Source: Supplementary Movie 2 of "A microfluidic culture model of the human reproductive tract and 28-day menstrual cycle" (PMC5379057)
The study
The authors build microfluidic platforms that culture mouse ovary together with human fallopian tube, endometrium, ectocervix and liver tissue under circulating medium, and examine the tissues over a 28-day regime of added pituitary-type hormones (FSH for 14 days, an hCG pulse, then medium without FSH).

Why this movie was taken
It monitors the cilia of the human fallopian epithelium, which contains ciliated and secretory cells. Pieces of the inner tube layer (about 2 × 2 mm, epithelium and underlying stroma) were cultured in the five-tissue platform (Quintet-MFP) and removed for filming after 21 days, 7 days after the hCG pulse. Single greyscale panel; no stain or fluorescent marker is described for the movies. Filmed on an Andor spinning disk system, 50 frames, 10 ms exposure plus 10 ms readout each (so about 20 ms per frame, about 1 s in total, if acquired continuously). No clock or scale bar is visible.

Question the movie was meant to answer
What is the state of the cilia on the fallopian epithelium after 21 days of culture; is there any movement, and where?

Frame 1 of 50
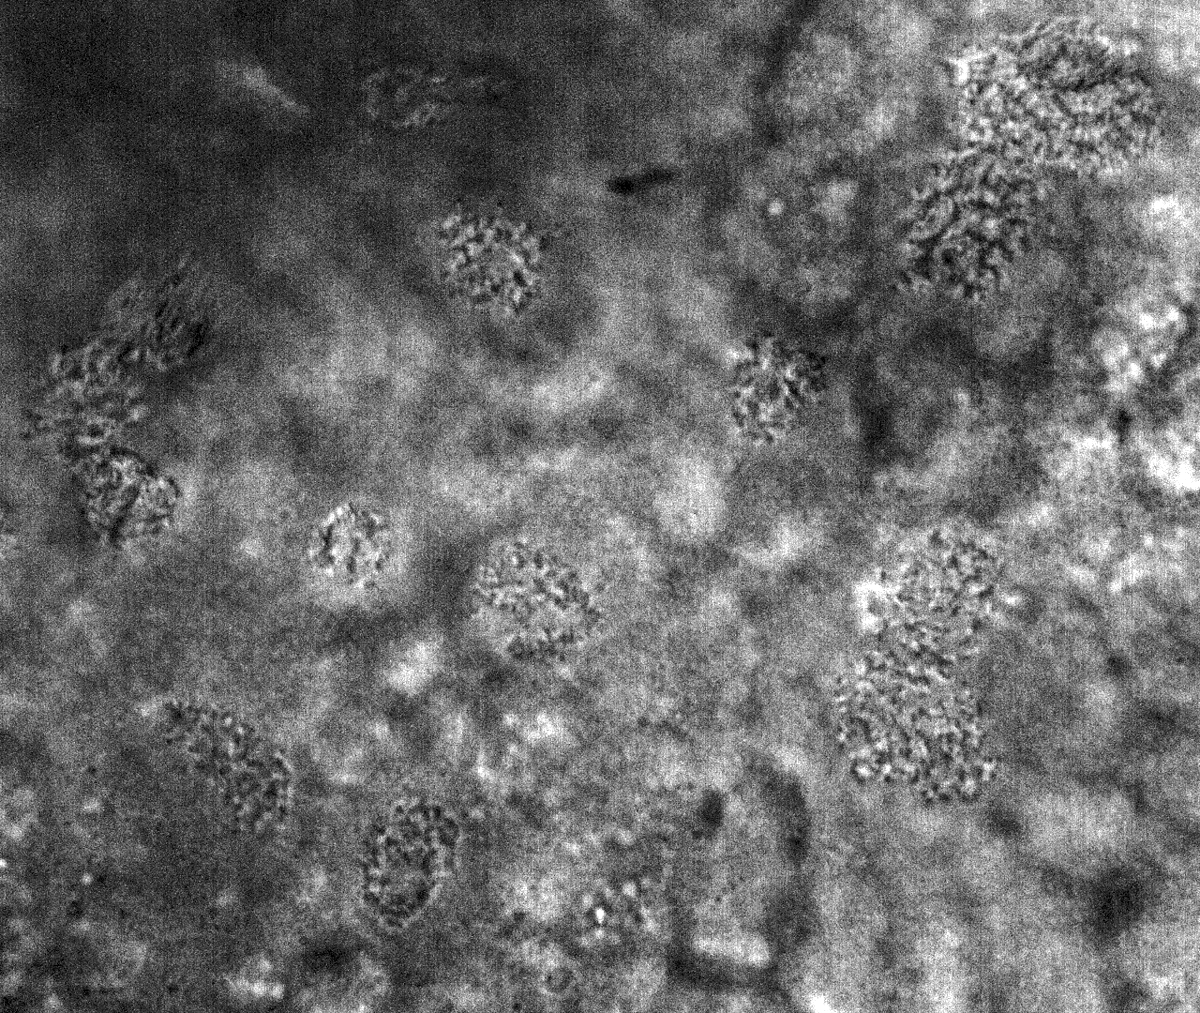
The fallopian epithelium still carries multiciliated cells after 21 days in the platform. We look down on its lumenal surface, unstained, so contrast comes from refraction. Each round or oval granular patch is probably the ciliary tuft of one cell, its cilia seen nearly end-on as grains; the larger patches are probably two or more neighbouring tufts. In the close-up, one cluster of three joined lobes shows fine parallel streaks in one lobe, as expected where cilia lean over or the surface tilts and the shafts are seen from the side. The smoother ground between tufts probably includes secretory cells, though their borders cannot be resolved.

In the tube, each motile cilium bends as dynein motors, fuelled by ATP, slide its microtubule doublets. Coordinated strokes move fluid and help carry the egg, while secretory cells add proteins to that fluid. Work elsewhere shows that estrogen supports ciliation, that progesterone suppresses it in primates (PMC9100958) and that progesterone can slow beating in mice (PMC2887877). Seven days after hCG, the cultured ovary may be providing progesterone, but this movie cannot test that.

Cilia in tubes from women without endometriosis beat at about 5.3 to 5.8 Hz (PMC5948789), so one second should span several strokes. A single frame shows that cilia persist, not that they beat; the coming frames must show which tufts move.

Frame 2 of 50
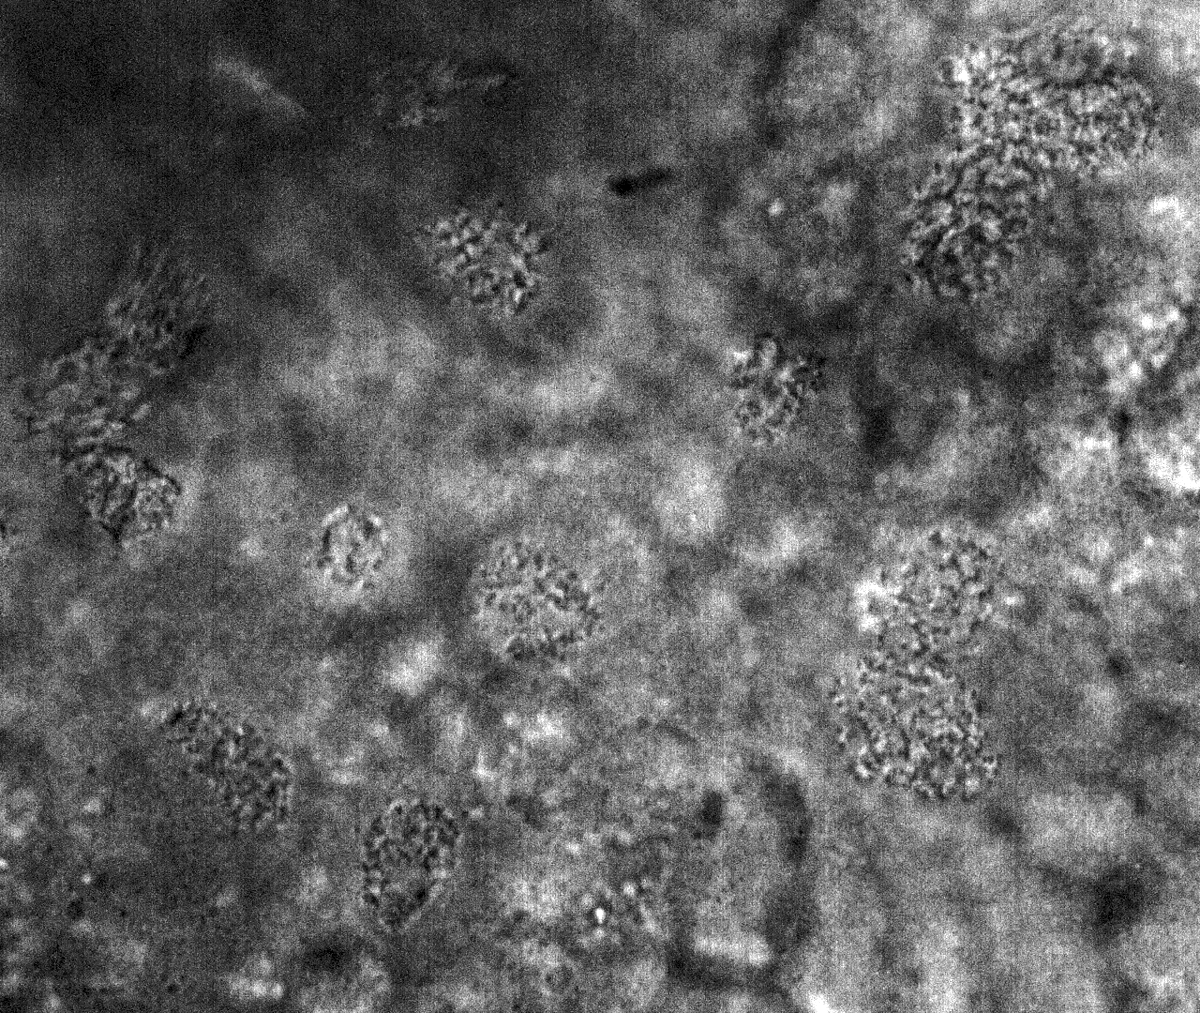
Some of the ciliated cells appear to be beating: their cilia change position within a single frame step, while the epithelium beneath them stays still. The clearest case is the three-lobed cluster, where the leaning shafts of its long-shafted lobe loosen into a wider fan and begin to swing back, and grains in the middle lobe shift with them. The single tuft nearest this cluster also leans slightly further toward it, and the faint tuft in the darker region changes outline. Structures between tufts hold their places, which argues against drift of the whole tissue.

About 20 ms is roughly a tenth of a 5 Hz cycle, so shifts this small fit part of a stroke, probably driven by dynein sliding the doublets. Passive bending by local fluid movement is not excluded until positions repeat. Several other tufts show only subtle grain changes, so whether they are idle or between fast phases is still open.

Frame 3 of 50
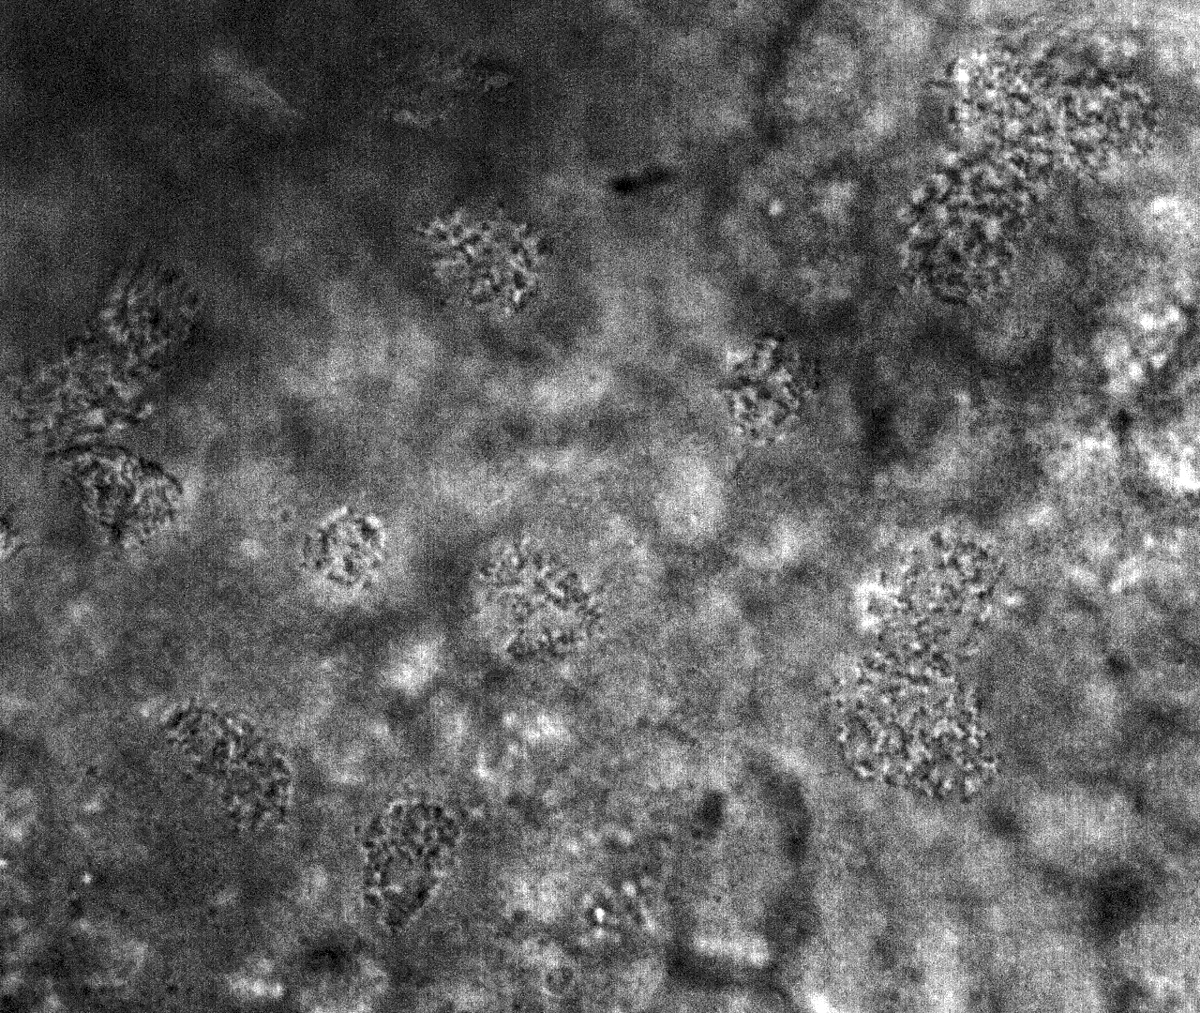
The cilia keep moving through a second frame step, and the compact lobe of the three-lobed cluster changes too. A long, curved line lengthens along its margin facing the middle lobe, as expected when cilia swing over together and their shafts come into side view. The long-shafted lobe draws in at its outer end, and the neighbouring single tuft leans further toward the cluster. A small tuft across the tissue shifts in roughly the same direction, while the faint tuft moves the opposite way and the ground between tufts stays put.

Such local bending, with cilia in one cell leaning alike, fits dynein-driven strokes with basal bodies aligned within the cell. The similar direction in separate tufts could reflect shared tissue polarity, known in other ciliated epithelia, or fluid pushing them; the faint tuft's opposite movement fits less well with one current pushing all of them. Power and recovery strokes cannot yet be told apart, and no cycle has closed. Several granular tufts still change little, so activity looks uneven between cells.

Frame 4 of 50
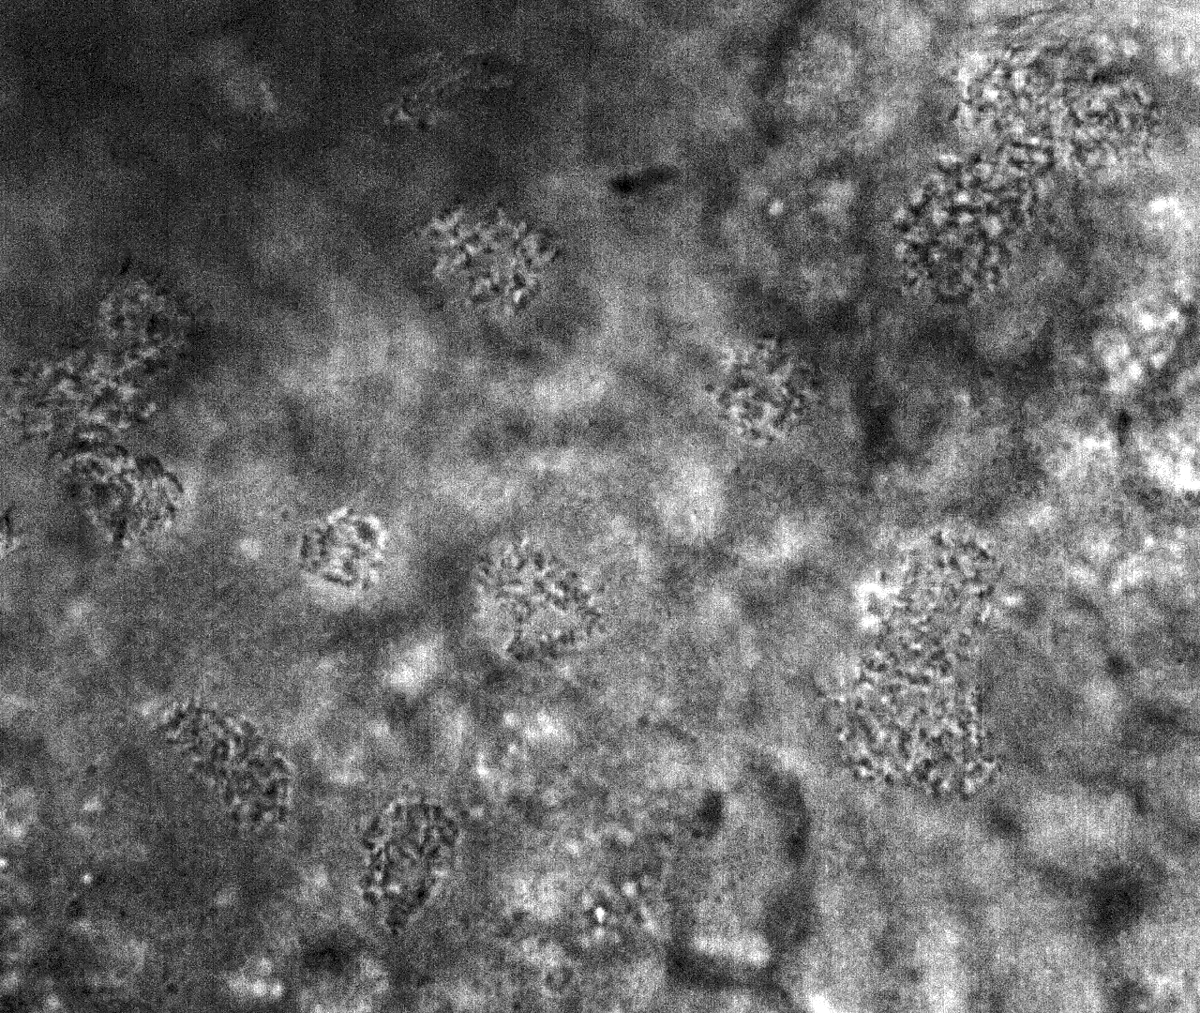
The cilia of the three-lobed cluster swing out of their side-on posture in a single step. In the long-shafted lobe the long shafts give way to a rounded, grainy patch with a few short shafts at its far margin, as expected if most cilia rise toward upright and are seen nearer end-on. The middle lobe moves the same way and pushes a fringe of shafts toward the edge of the view. In the compact lobe, the long curved line at its margin breaks up, so its cilia are also changing angle.

So large a change in about 20 ms suggests a fast part of the stroke, though one view cannot distinguish power from recovery. Elsewhere, the neighbouring single tuft keeps leaning toward the cluster, and the small tuft beside the large pair of tufts across the epithelium shifts the same way. The faint tuft becomes more streaked and still shifts slightly the other way. That exception weakens the idea of one current pushing every tuft, but most moving tufts still agree in direction. Several tufts farthest from the faint tuft change little, and no full cycle has yet closed.

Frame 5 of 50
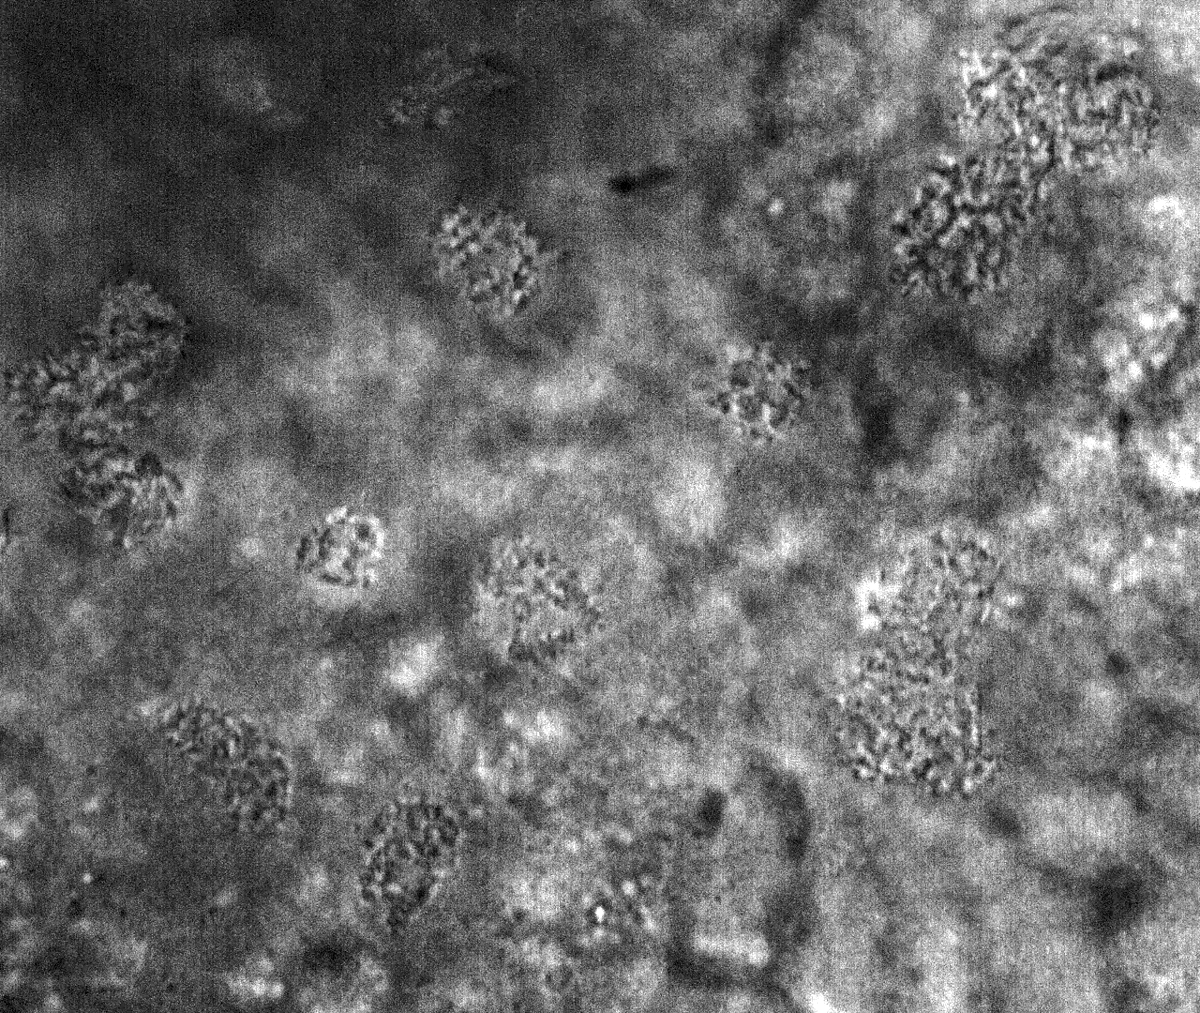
The three-lobed cluster nears the end of its first visible swing. Its middle lobe almost stops with a fringe of shafts pointing toward the edge of the view, while the long-shafted lobe is now a compact, grainy patch. Slowing before a reversal is what a bending stroke should show.

The large pair of tufts across the epithelium is at a different stage. In its outer tuft, cilia lie over as long, curved shafts along the margin, a posture that built up over the last few steps. In its inner tuft, separate grains lengthen and join into short, winding lines, as expected when neighbouring cilia tilt together in small groups. The small tuft beside the pair regroups into clumps around small gaps and shifts slightly away from it. Such different changes at once fit cells beating out of phase better than one shared current.

The granular single tufts, the central one and the two farthest from the faint tuft, change only slightly. About 80 ms is less than half of a 5 Hz cycle, so slow, weak or end-on beating cannot yet be separated from none.

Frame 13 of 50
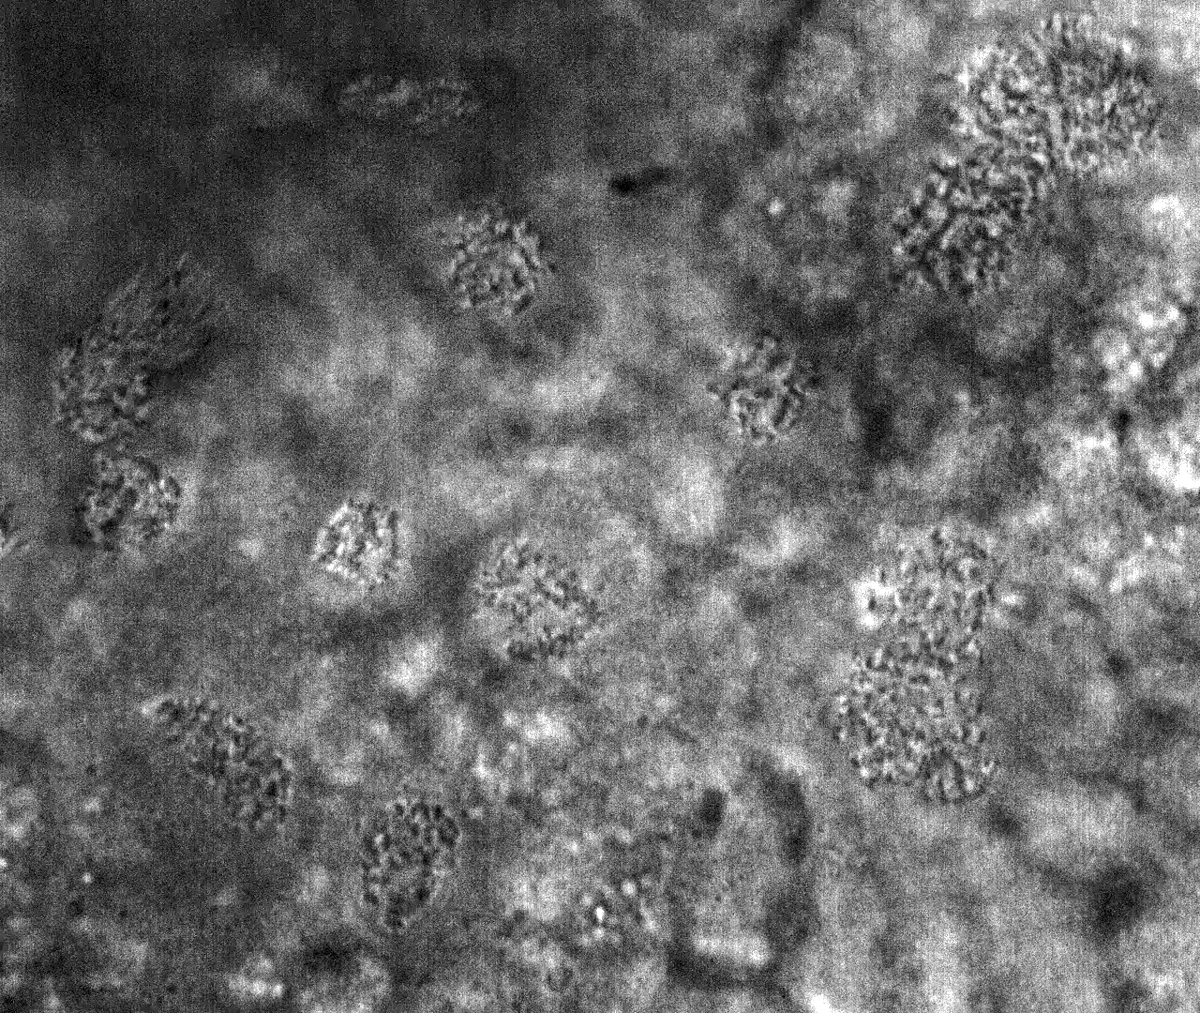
The three-lobed cluster completes the reverse swing. Over about 140 ms its cilia leave the side near the edge of the view and lean the other way as long, parallel shafts, much as at the start, then nearly hold that posture over the last steps. The middle lobe reaches this lean about 40 ms before the long-shafted lobe, so the two cells move together but slightly out of step. A sweep followed by a near-pause fits a dynein-driven stroke reaching its end, though whether this is the power or recovery stroke is unclear.

In the large pair, the inner tuft shows long winding lines again, as it did at the start, about 160 ms earlier. That would be roughly 6 Hz if acquisition was continuous, so this cell may beat faster than the three-lobed cluster. The faint tuft shifts opposite to the cluster's swing, further weakening a shared current.

The granular single tufts shift a few grains at their margins and a gap in one tuft fills in, while nearby ground stays fixed. Their cilia may therefore be moving with a small visible swing; whether this repeats is still open.

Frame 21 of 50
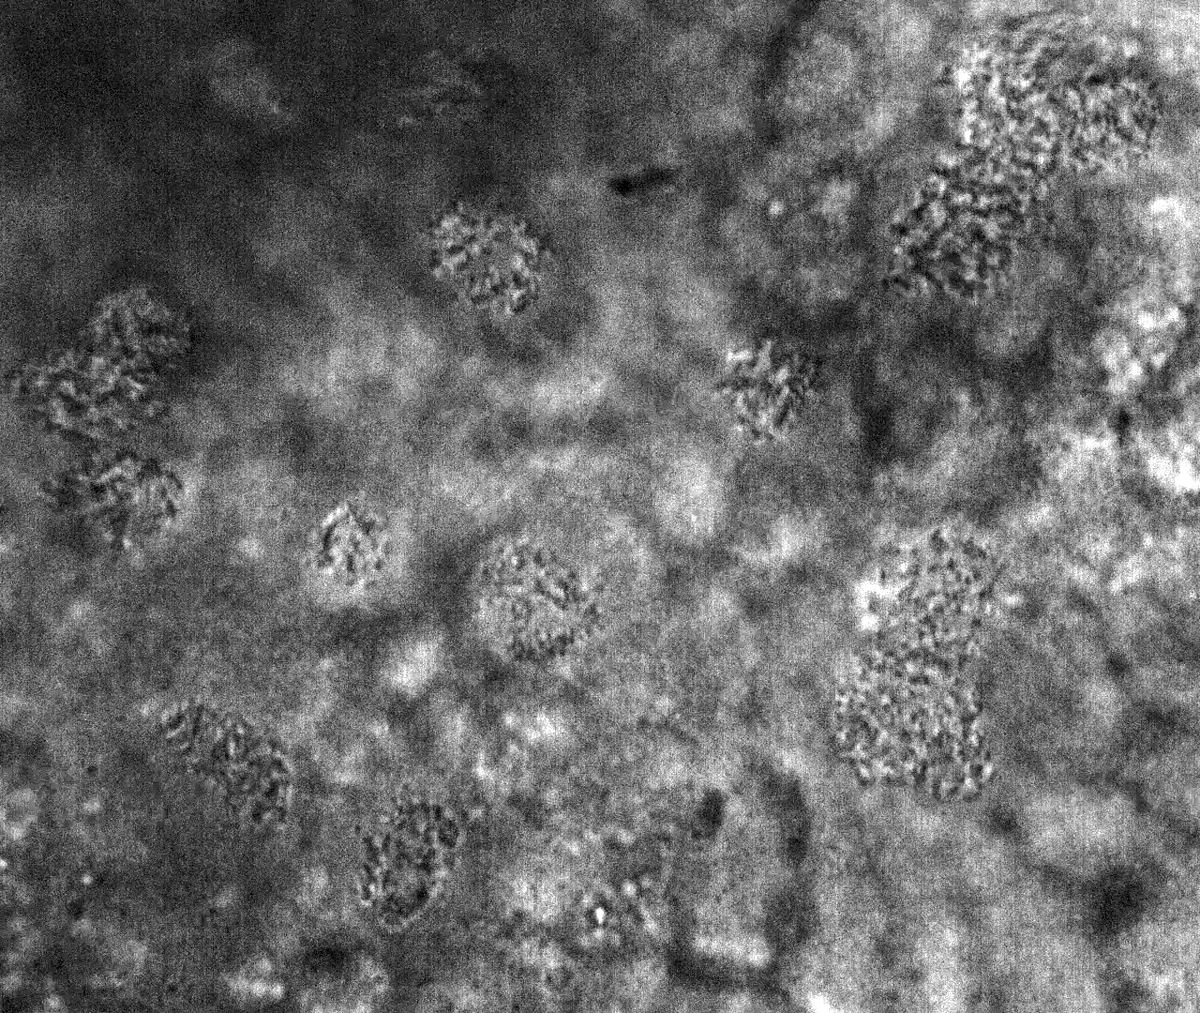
The three-lobed cluster closes its first full cycle. Its cilia give up the long, parallel lean and sweep back mainly within about 80 ms; the middle and compact lobes then hold short, fringed shafts toward the edge of the view for several steps before drawing in slightly. This posture matches the one near frame 6, some 14 frames or 0.28 s earlier, so the cluster beats at about 3.5 Hz, below the rate of 5.3 to 5.8 Hz reported for tubes without endometriosis. The middle lobe again turns slightly before the long-shafted lobe.

Other cells keep their own time. The inner tuft of the large pair has returned to similar postures about every 8 frames, near 6 Hz. The neighbouring single tuft has leaned away from the cluster, lingered there, and is only now starting back. Repeated reversal at different rates points to active, dynein-driven bending in each cell rather than a shared current.

The granular single tufts are not arrested: their grains and margins begin to repeat earlier positions after roughly 12 to 14 frames. Their swing looks small, probably because the cilia are seen nearly end-on or bend through a short arc. The two-lobed cluster also changes grain by grain, but its rhythm is not yet clear.

